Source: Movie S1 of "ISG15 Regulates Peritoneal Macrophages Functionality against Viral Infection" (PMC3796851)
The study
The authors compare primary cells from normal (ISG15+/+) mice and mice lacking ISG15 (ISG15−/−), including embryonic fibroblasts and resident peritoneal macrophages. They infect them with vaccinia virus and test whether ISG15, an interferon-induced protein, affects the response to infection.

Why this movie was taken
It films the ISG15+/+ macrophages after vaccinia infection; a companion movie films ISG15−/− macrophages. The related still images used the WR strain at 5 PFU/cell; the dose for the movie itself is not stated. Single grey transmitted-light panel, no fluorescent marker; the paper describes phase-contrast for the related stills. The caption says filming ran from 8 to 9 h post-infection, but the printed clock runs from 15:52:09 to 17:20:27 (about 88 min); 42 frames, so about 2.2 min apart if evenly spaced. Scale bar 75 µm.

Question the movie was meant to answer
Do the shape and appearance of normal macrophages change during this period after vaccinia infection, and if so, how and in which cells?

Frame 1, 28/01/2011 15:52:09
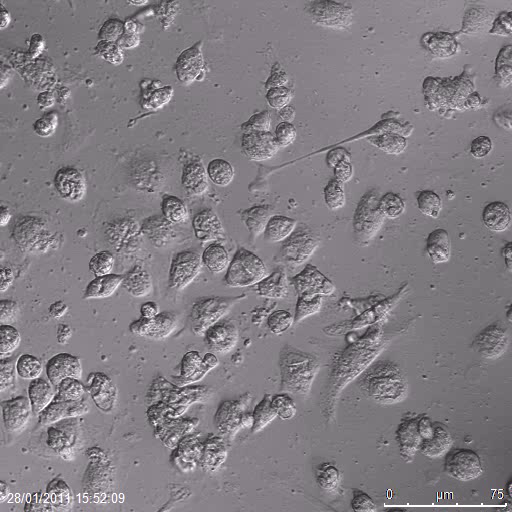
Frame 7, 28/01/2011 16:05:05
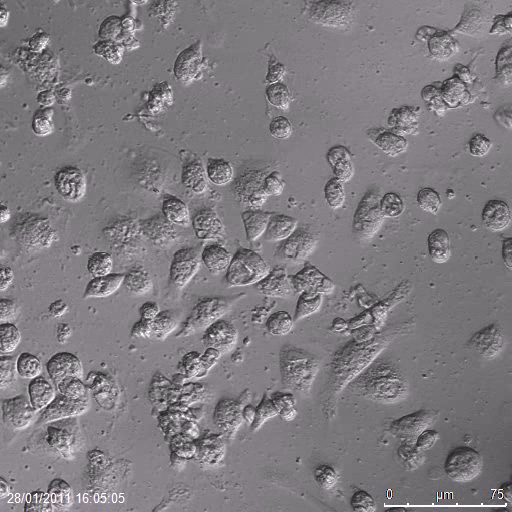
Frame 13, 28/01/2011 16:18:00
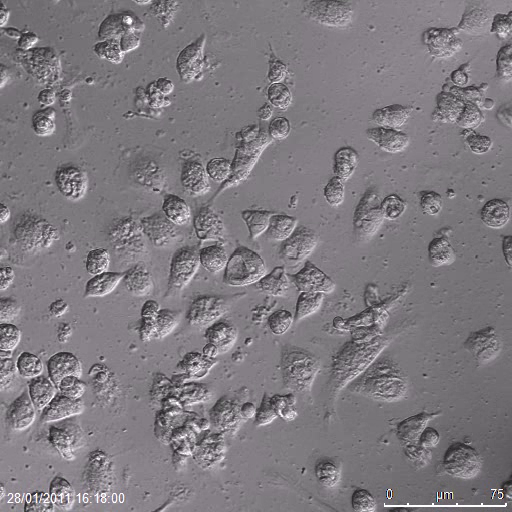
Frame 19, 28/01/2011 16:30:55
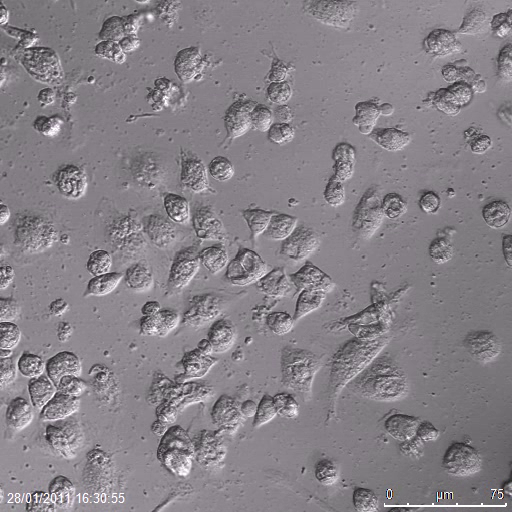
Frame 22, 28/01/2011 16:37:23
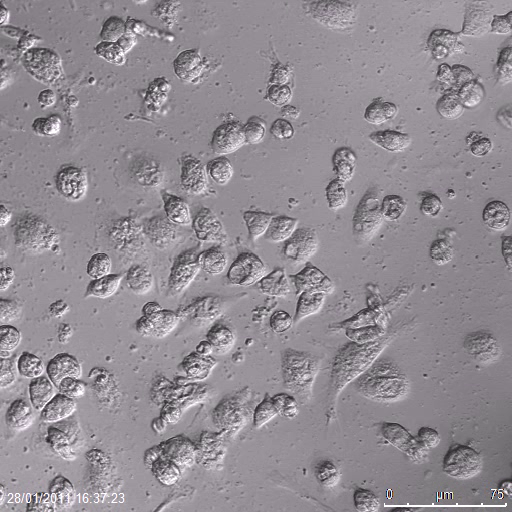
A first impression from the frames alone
An anchored cell converts a straight internal line into large clear compartments, then loses them. The frames show a thin straight bright line, roughly 10 µm long, across this cell until about 16:09. From about 16:13 smooth clear compartments occupy much of the interior, and a lens-shaped one lies at the upper end around 16:22-16:28. By about 16:54 the cell is evenly granular, while its footprint hardly changes. The notes call this cell merely anchored with a slightly shifting interior, so a large reversible reorganisation is unexplained. Possible causes (inference) are macropinosomes or lysosome-derived vacuoles that fuse and shrink, a membrane fold or boundary between two overlapping cells, or a cell or rod-like particle taken up and then processed. Recovery without rounding would make it a non-lethal vacuolation response. A fold or overlap is the strongest competitor.

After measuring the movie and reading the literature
Short-lived fluid bubbles inside one infected macrophage
In the one immune cell followed in a virus-treated dish, two clear bubbles about 5-6 µm wide appeared, seemed to join and vanished within roughly 15 minutes; two similar bubbles tracked in uninfected cells of the same paper also formed and shrank, so the virus need not be the cause.

The key tests, a fluid dye, membrane and nuclear markers, and counts against mock-infected cells, cannot be run on these movies. What follows concerns one episode in one cell.

Macrophages take in droplets of medium as clear vacuoles that shrink within minutes. This event is best read as such vacuoles, seen beside another structure that makes them look more dramatic.

The cell keeps its angular outline. From the start it contains a smooth round body, edged by a straight bright line about 9 µm long lying almost along the optical shear axis. The line is not turned into vacuoles: by eye it is there again in frames 14-15 and 18-20, as the wall between the round body and the new compartments, although the automatic filter did not confirm its return. The round body is optically thinner than cytoplasm and outlasts the vacuoles; nucleus or long-lived vacuole cannot be told apart.

The new compartments occupy only frames 12-20. A small vesicle is followed by a lower vacuole; an upper one appears at the apex in frame 15. Both reach about 5-6 µm. In frame 19 one elongated compartment stands in their place, and by frame 21 it is nearly gone. Shading is reversed relative to the cell: 45-87 at the upper site in frames 15-20, at most 39 otherwise, whole cell -10 to -21. Random in-cell positions can give similar values (95th percentile 65), and the lower site reads above 50 in three frames without a clear vacuole, so the case rests on shape and time course too. Drift, focus and repetition do not explain it.

In Movie S3, uninfected, 2 of 2 hand-picked vacuoles, in two neighbouring cells, appear beside ruffles and shrink from 5.6 to about 3.1 µm in roughly 8-10 minutes. So vacuoles of this kind occur without virus. The match is incomplete: those two persisted to the end of tracking, no fusion was shown, the fit was coarse, and no ruffle was seen closing onto the cell in the main movie. The growth of the lower vacuole from a small vesicle also leaves endosomal enlargement open. No matching episode was seen in sampled crops of infected knockout cells, but absence is not established.

The paper does not discuss vacuoles in the passages found; Figs 1 and 3 were viewed, the others were not. Nearest known is macropinosome shrinkage in macrophages within 15 minutes; ruffle closure has also been filmed. Only the vaccinia setting is left as new, and any causal role of virus is untested.

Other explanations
(1) Virus-induced or other enlargement of lysosomes/endosomes, about 12%: the growth from a small vesicle fits it; 1 followed case, quick reversal and similar vacuoles in uninfected cells weigh against needing virus. Infection of this cell is not shown. 
(2) Engulfed cell or apoptotic body, with the round body as phagosome, about 12%: its shrinkage and the apoptotic setting fit; no uptake is seen and it is optically thinner than the cytoplasm. 
(3) Surface fold or border of overlapping cells, about 8% for the vacuoles: these are closed ovals with reversed shading inside a constant outline. For the straight line alone it stays open (about 25%), because nuclei could not be counted. 
(4) Rod or crystal causing the line, about 5% for the line: a birefringent needle along shear could look bright; the change of angle and the by-eye return at the compartment edge speak against it. 
(5) Focus, drift or splice artefact, about 3%.

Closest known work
Nearest, passages opened: PMC9203271, macrophage macropinosomes shrink to about 20% of volume between 5 and 15 min after M-CSF; same cell class, fate and time scale, but stimulated bone-marrow macrophages, dextran-labelled, no virus. What is left as new: only the setting, one vaccinia-treated peritoneal macrophage at about 8-9 h, and the apparent merging of two vacuoles, neither tested. PMC2726762 (passages opened): ruffles closing into macropinosomes in RAW264 macrophages by phase-contrast time-lapse; no virus. PMC4973667 (passages opened): vaccinia in macropinosomes of HeLa cells, 0-4 h after entry. PMC11581322 (passages opened): reversible vacuolation after BK polyomavirus in kidney cells, lasting many hours. PMC4823870 (abstract only): constitutive macropinocytosis in macrophages. PMC2119679 could not be opened.

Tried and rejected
Template search for reversed-shading discs: at 0.8 it found nothing in S1 or S2 but also missed the known vacuole (best score 0.61), so that null is void. At 0.58 it gave 197 sites in S1 and 271 in S2; those displayed were mostly gaps and edges between cells, and the opposite sign gave as many in S1 (75 against 73 per frame), so it is not specific. Automated vesicle counting in S3/S4 returned no output. Template sizing of the round body did not lock on. A neighbouring cell at (287,325) has a granular rounded compartment over frames 20-39; not counted as a repeat because it looks cell-like.

